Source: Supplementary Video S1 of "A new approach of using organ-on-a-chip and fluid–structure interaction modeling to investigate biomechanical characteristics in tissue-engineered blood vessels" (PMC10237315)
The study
The authors build a straight tube-shaped blood vessel from GelMA hydrogel containing human aortic smooth muscle cells, coat its inner surface with human umbilical vein endothelial cells, mount it in a PDMS microfluidic chip, and compare perfusion experiments with a computer model of the fluid and the vessel wall.

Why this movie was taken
It records the vessel on an Olympus IX83 inverted microscope while a peristaltic pump drives endothelial cell medium through it (set to 500 µL/min, 1 Hz pulse). Nominal vessel diameters are 2.0 mm inner and 5.0 mm outer. Some cell clusters were added to the medium to make the flow visible. No fluorescent marker is described. Single panel, side view; no structures are labelled. Scale bar 500 µm; no clock is visible and the frame interval is not stated. The hand icon is a mouse cursor.

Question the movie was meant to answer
How, if at all, do the vessel and the fluid inside it move during pumped perfusion?

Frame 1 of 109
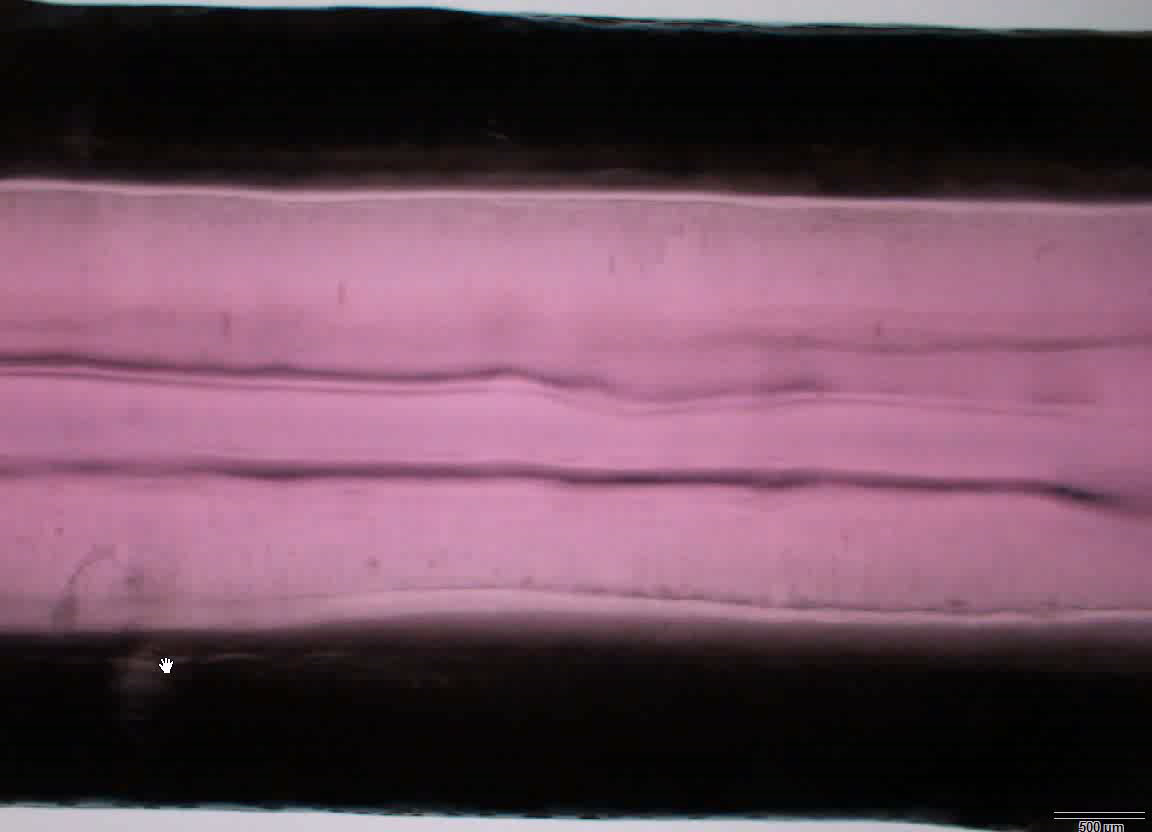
This engineered vessel is a soft GelMA tube seeded with human aortic smooth muscle cells, its inner surface coated with umbilical vein endothelial cells. In an artery, each pressure pulse stretches the elastic wall, which then recoils; smooth muscle carries circumferential strain while endothelium senses fluid shear. At 1 Hz any distension here should be passive gel elasticity, because smooth muscle contracts too slowly to follow each beat. From the set flow and nominal bore I estimate a mean speed near 2.7 mm/s, laminar, with wall shear around 0.1 dyn/cm², far below arterial levels. The experiment asks whether the pulses visibly displace the wall, and how the fluid travels, with added cell clusters as tracers.

The lumen is open: a medium-filled, light-transmitting channel about 2.4 mm across lies between two opaque bands, each roughly 0.9–1 mm thick, that I read as wall seen edge-on. The lower luminal border bulges gently inward, so the cast bore is not perfectly uniform. Dark lengthwise lines in the channel are probably ridges or folds on the near or far inner surface, though optical edges of the chip are possible. Small specks may be cell clusters in the medium or cells on the wall. One frame cannot show whether flow has begun or the wall is pulsing, and individual cells are not resolved.

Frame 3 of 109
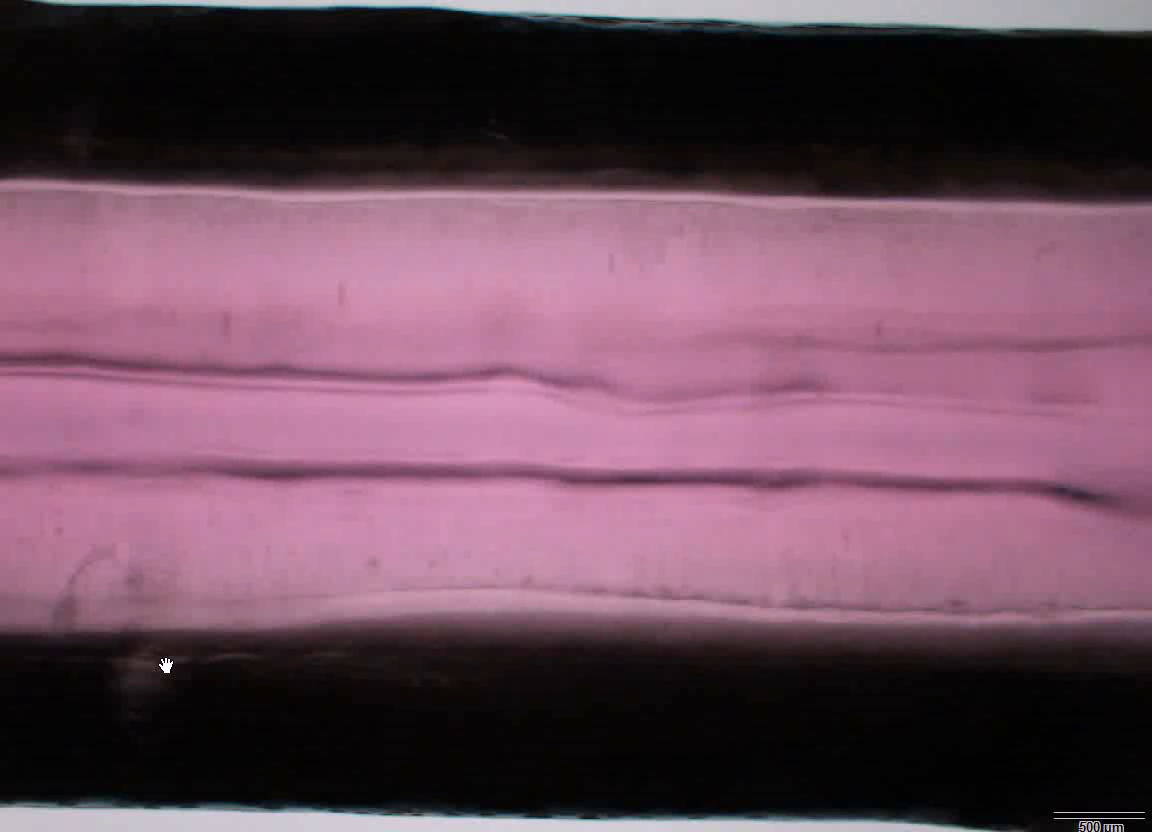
The vessel shows no distension or recoil over this short interval: both luminal borders, the outer edges and the inward bulge keep their positions to within a few micrometres. These frames look like one captured picture shown repeatedly, so the stillness may say nothing about the wall. It cannot yet separate a wall too stiff to respond from a quiet phase between pulses.

The small specks also stay put, but for the same reason this does not show whether they are stuck to the wall. At the mean speed I estimated, a cluster carried in mid-stream would cover about 270 µm in a tenth of a second, so a free tracer should be obvious once a new picture arrives. The lengthwise lines keep their shape, which would fit fixed surface relief, though a later picture is needed to test that too.

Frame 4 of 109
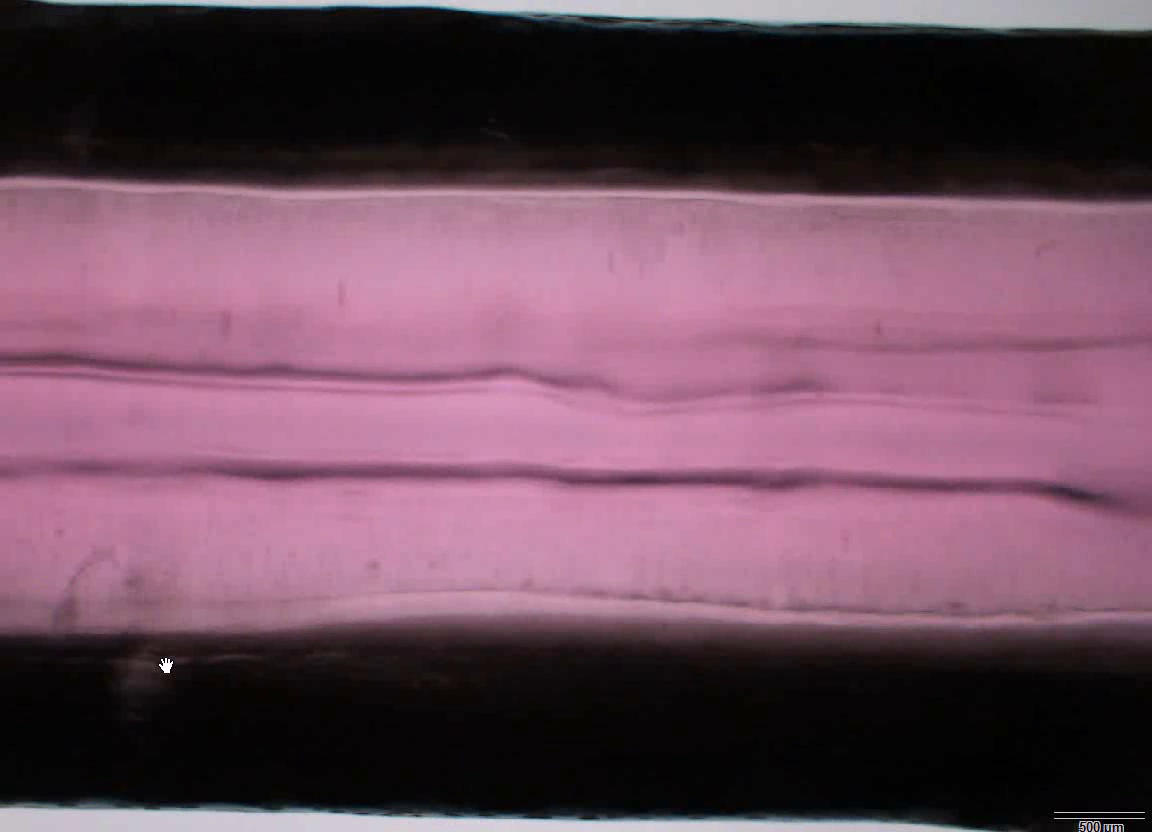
The vessel begins to distend, so medium pressure inside the lumen is probably rising and pushing the soft gel outward. Both luminal borders move away from the axis by about 10 µm each, in opposite directions, widening the roughly 2.4 mm bore by about 20 µm, or just under 1%. The mid-lumen ridge nearest the axis stays in place, so the chip has not drifted. Large human arteries typically widen by several percent per beat, so this is a small stretch or only its beginning.

The outer edges follow by about 3 µm, as expected for a thick wall in which displacement fades with radius. Smooth muscle and endothelial cells near the lumen would be stretched passively around the circumference.

One small step does not establish a pulse. The row of dark specks along one luminal border moves outward with it, which fits cells or debris attached to the inner surface. No cluster can be followed through the lumen, so flow is not yet demonstrated.

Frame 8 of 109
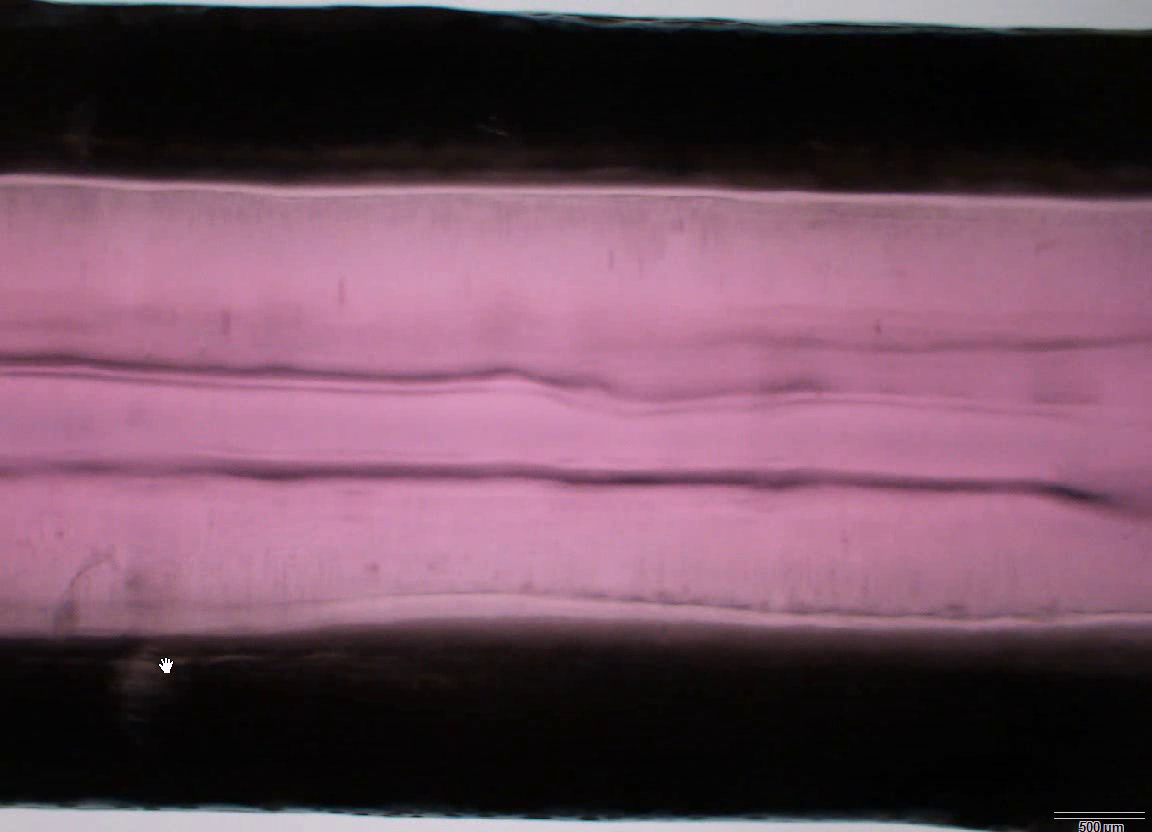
The vessel keeps distending as luminal pressure probably continues to rise. Both luminal borders move outward by another 10 to 13 µm each, widening the bore by about 22 µm, for nearly 2% since the resting frames. The mid-lumen ridges and specks near the axis stay in place, so this is not drift of the chip or image. If these ridges lie on the near or far wall, radial expansion would move them mainly along the line of sight.

Rising fluid pressure would push the inner gel outward and passively stretch the smooth muscle cells around the circumference. The outer edges follow by about 4 to 5 µm, roughly a third to a half of the luminal displacement, as expected for a thick, nearly incompressible wall.

If the borders return, this would favour a pump pulse and count against a stiff wall or stopped pump. No travelling cluster yet demonstrates flow.

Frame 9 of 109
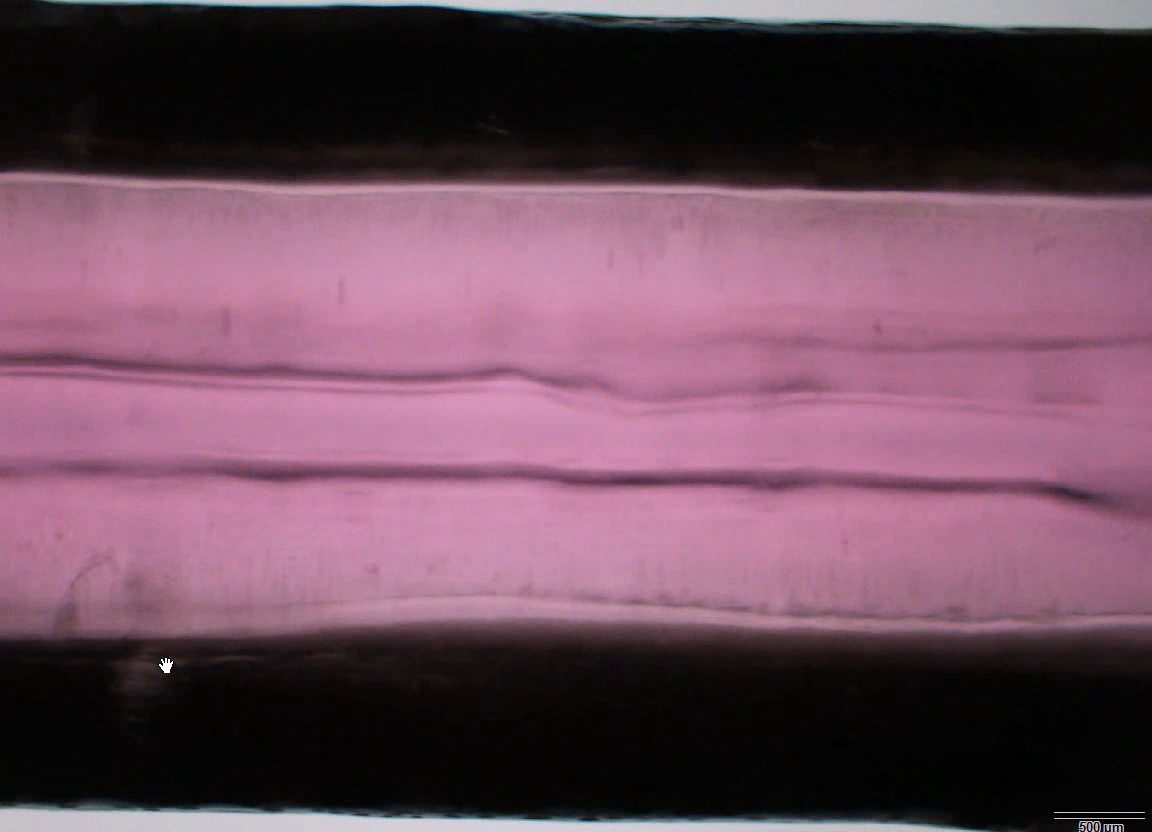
The vessel keeps distending, so the wall is still being loaded from inside. Both luminal borders move outward by about 10 µm in this step, the lower bulge included, widening the bore by about 0.8%, for roughly 2.6% since the resting frames. The opposed motion, with the mid-lumen ridges fixed and equally sharp, argues against chip drift or refocusing and strengthens the case for real expansion.

I estimate that viscous flow along this wide tube would cost only about 1 Pa per few centimetres, too little to stretch a kilopascal-range gel this far. The pressure therefore probably comes from the pump stroke meeting resistance or trapped volume downstream. Smooth muscle and endothelial cells at the lumen would share a passive circumferential strain of about 2.6%.

The outer edges have followed by about 10 µm in all, a third of the luminal displacement. No recoil is visible yet, so pulsation remains unproven, and no moving cluster demonstrates flow.

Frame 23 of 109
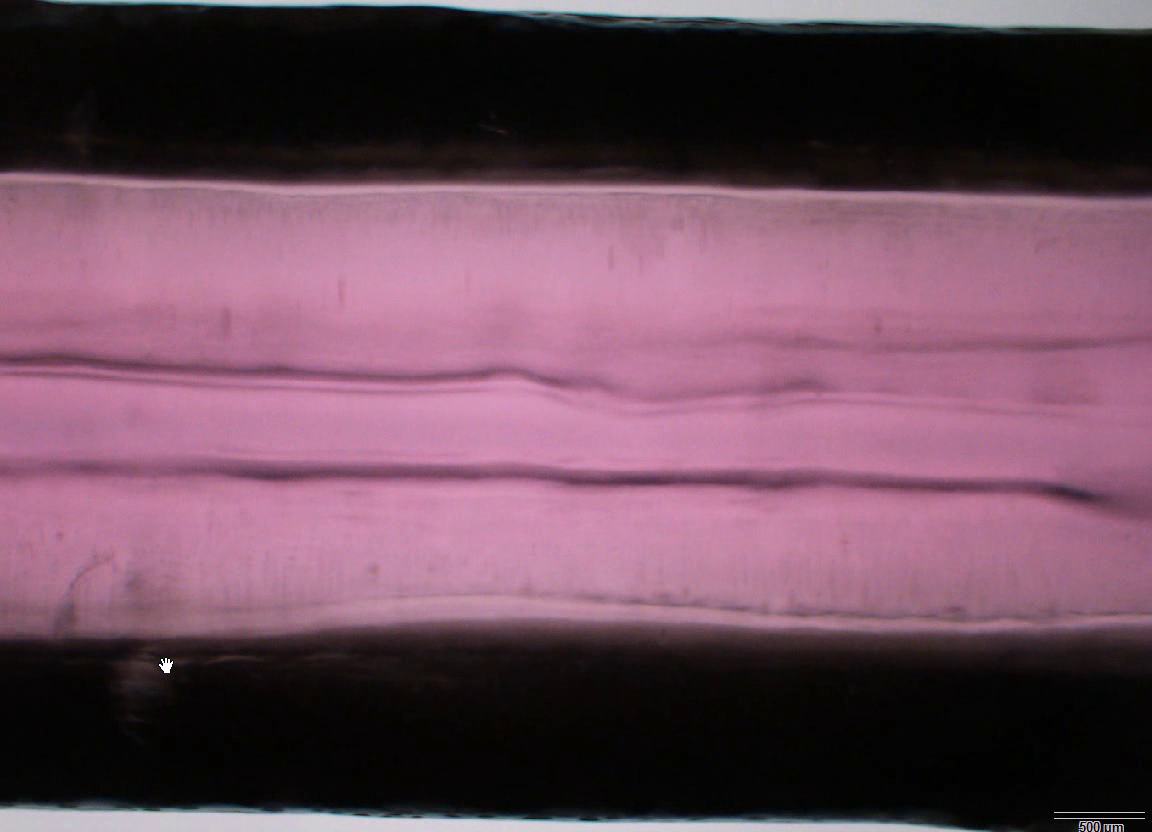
The vessel reaches its widest and then eases back, so luminal pressure probably overshoots and then falls gradually. The bore widens by another 9 µm up to about frames 13 and 14, roughly 3% above rest, then narrows by about 10 µm by frame 23, fastest at first. Both luminal borders and both outer edges share the reversal while the mid-lumen ridges hold, so it is a real radial change.

The slow easing probably means that medium drains downstream faster than it enters and the crosslinked GelMA returns part of its stored elastic energy. Viscous creep under a steady load would widen the bore, the opposite of what happens. The smooth muscle and endothelial cells are passively unloaded by under half a percent.

The fluid also shows its first motion. A very faint texture across the lumen, probably out-of-focus cells or other material in the medium, drifts along the axis in one direction by roughly 0.14 mm from frame 12 to 23, while the sharper specks stay fixed and so are probably attached to the wall. The drift's depth is unknown, so it does not give the mid-stream speed.

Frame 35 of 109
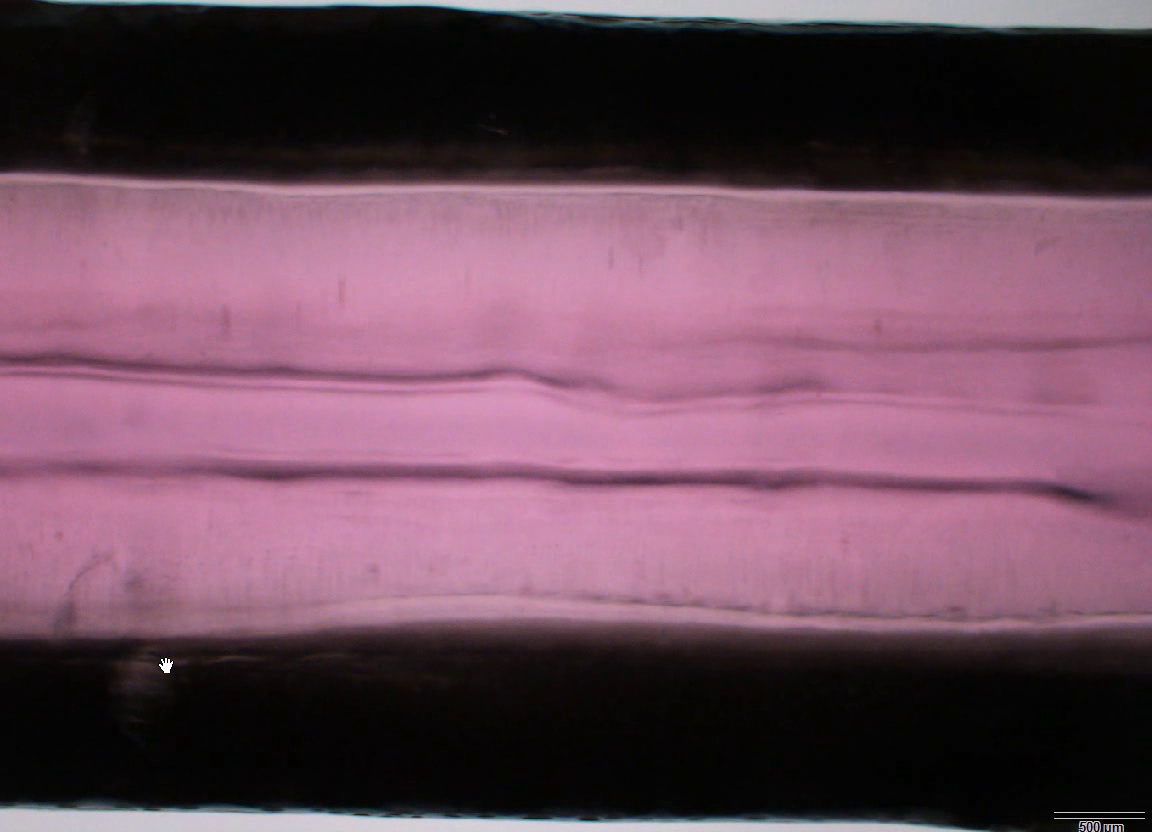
The vessel is nearly quiet mechanically, its bore easing by only 2 to 3 µm, so luminal pressure has probably settled onto a plateau. It remains about 2.5% wider than in the resting frames, with both luminal borders, the bulge and the outer edges held outward. The GelMA network therefore balances a sustained pressure elastically, and the smooth muscle and endothelial cells stay passively stretched with almost no further change.

A nearly constant bore does not mean still fluid. The faint texture in the lumen keeps drifting the same way, by roughly 90 µm over these frames, while the wall-attached specks stay put. Medium is therefore probably still passing through at close to equal inflow and outflow. The drift looks much the same across the width of the lumen, without the clear slowing toward the borders expected of tracers spread through a tube, so the texture may lie in one layer, perhaps settled near the tube's floor. Mid-stream speed remains unmeasured.

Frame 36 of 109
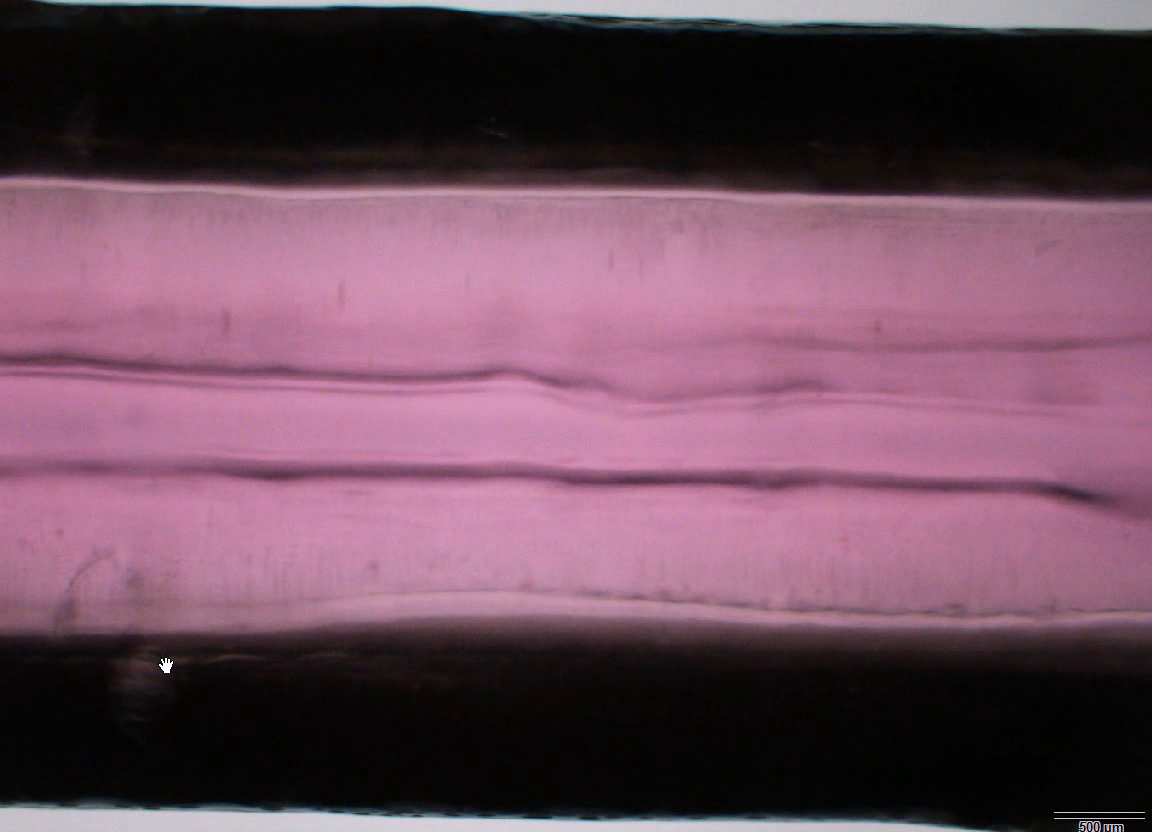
The vessel recoils in this single frame step, probably because luminal pressure falls as a pump stroke ends. Both luminal borders move inward by about 15 µm, bringing the lower bulge and its attached specks along, so the bore narrows by about 32 µm, or 1.3%. This undoes roughly half of the distension. The mid-lumen ridges stay put, which rules out chip drift, and the outer edges follow inward by about 5 µm. Specks nearer the axis barely shift, as expected if they ride on a curved wall shrinking radially.

The crosslinked GelMA network probably returns stored elastic energy, passively unloading the smooth muscle and endothelial cells. Active contraction is unlikely, since smooth muscle shortens over seconds or more, though the frame interval is unknown.

The vessel has now widened, held and recoiled, so a pulsating wall is the better explanation, but regular repetition is still needed to show a rhythm. The axial drift of the faint texture does not visibly continue in this step.

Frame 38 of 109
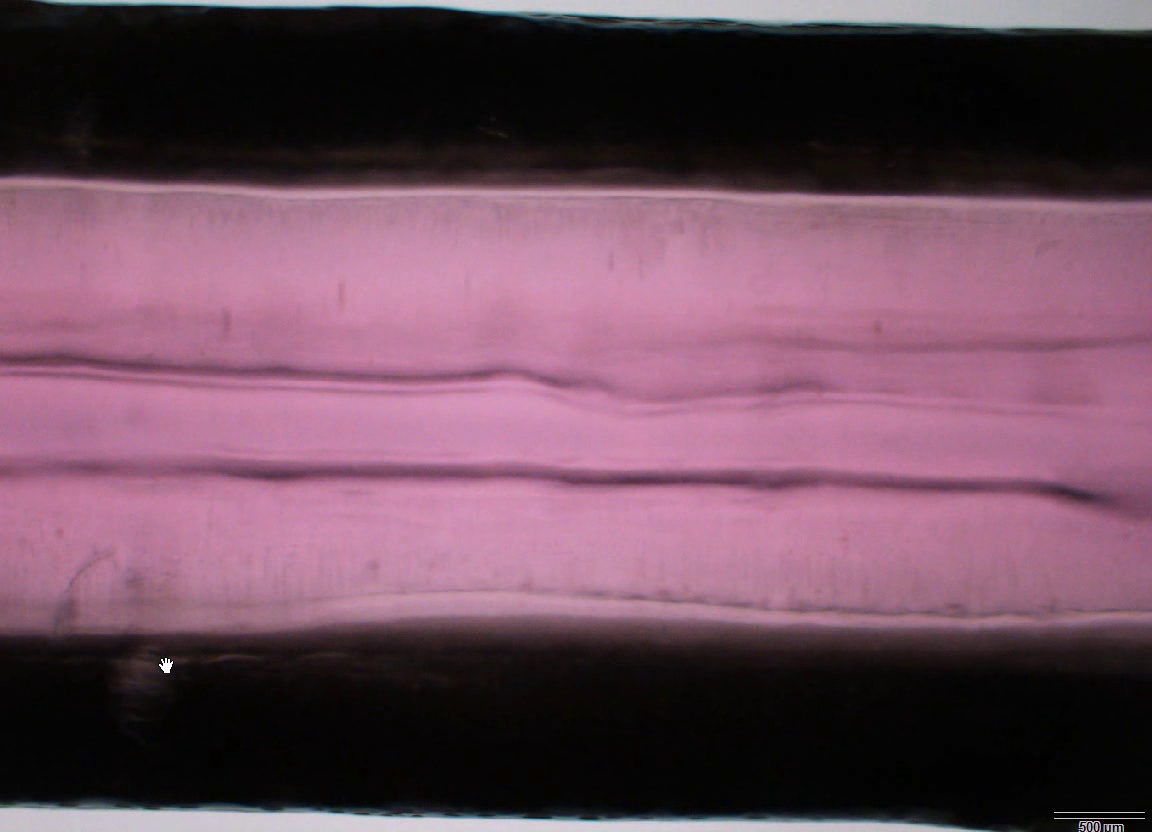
The vessel shows no change over these two frame steps: both luminal borders, the lower bulge with its attached specks, and the mid-lumen ridges hold to within a micrometre. The frames look like one captured picture repeated, so this tells us little about the wall. The recording seems to deliver a new picture only every two or three frames, so a fast pressure drop is sampled coarsely and a gradual recoil can look abrupt.

The bore is still about 27 µm wider than in the resting frames, so luminal pressure may not have finished falling and the GelMA may still hold some elastic energy. Whether the gel creeps inward after unloading cannot be judged here. Another widening is needed to establish a rhythm.

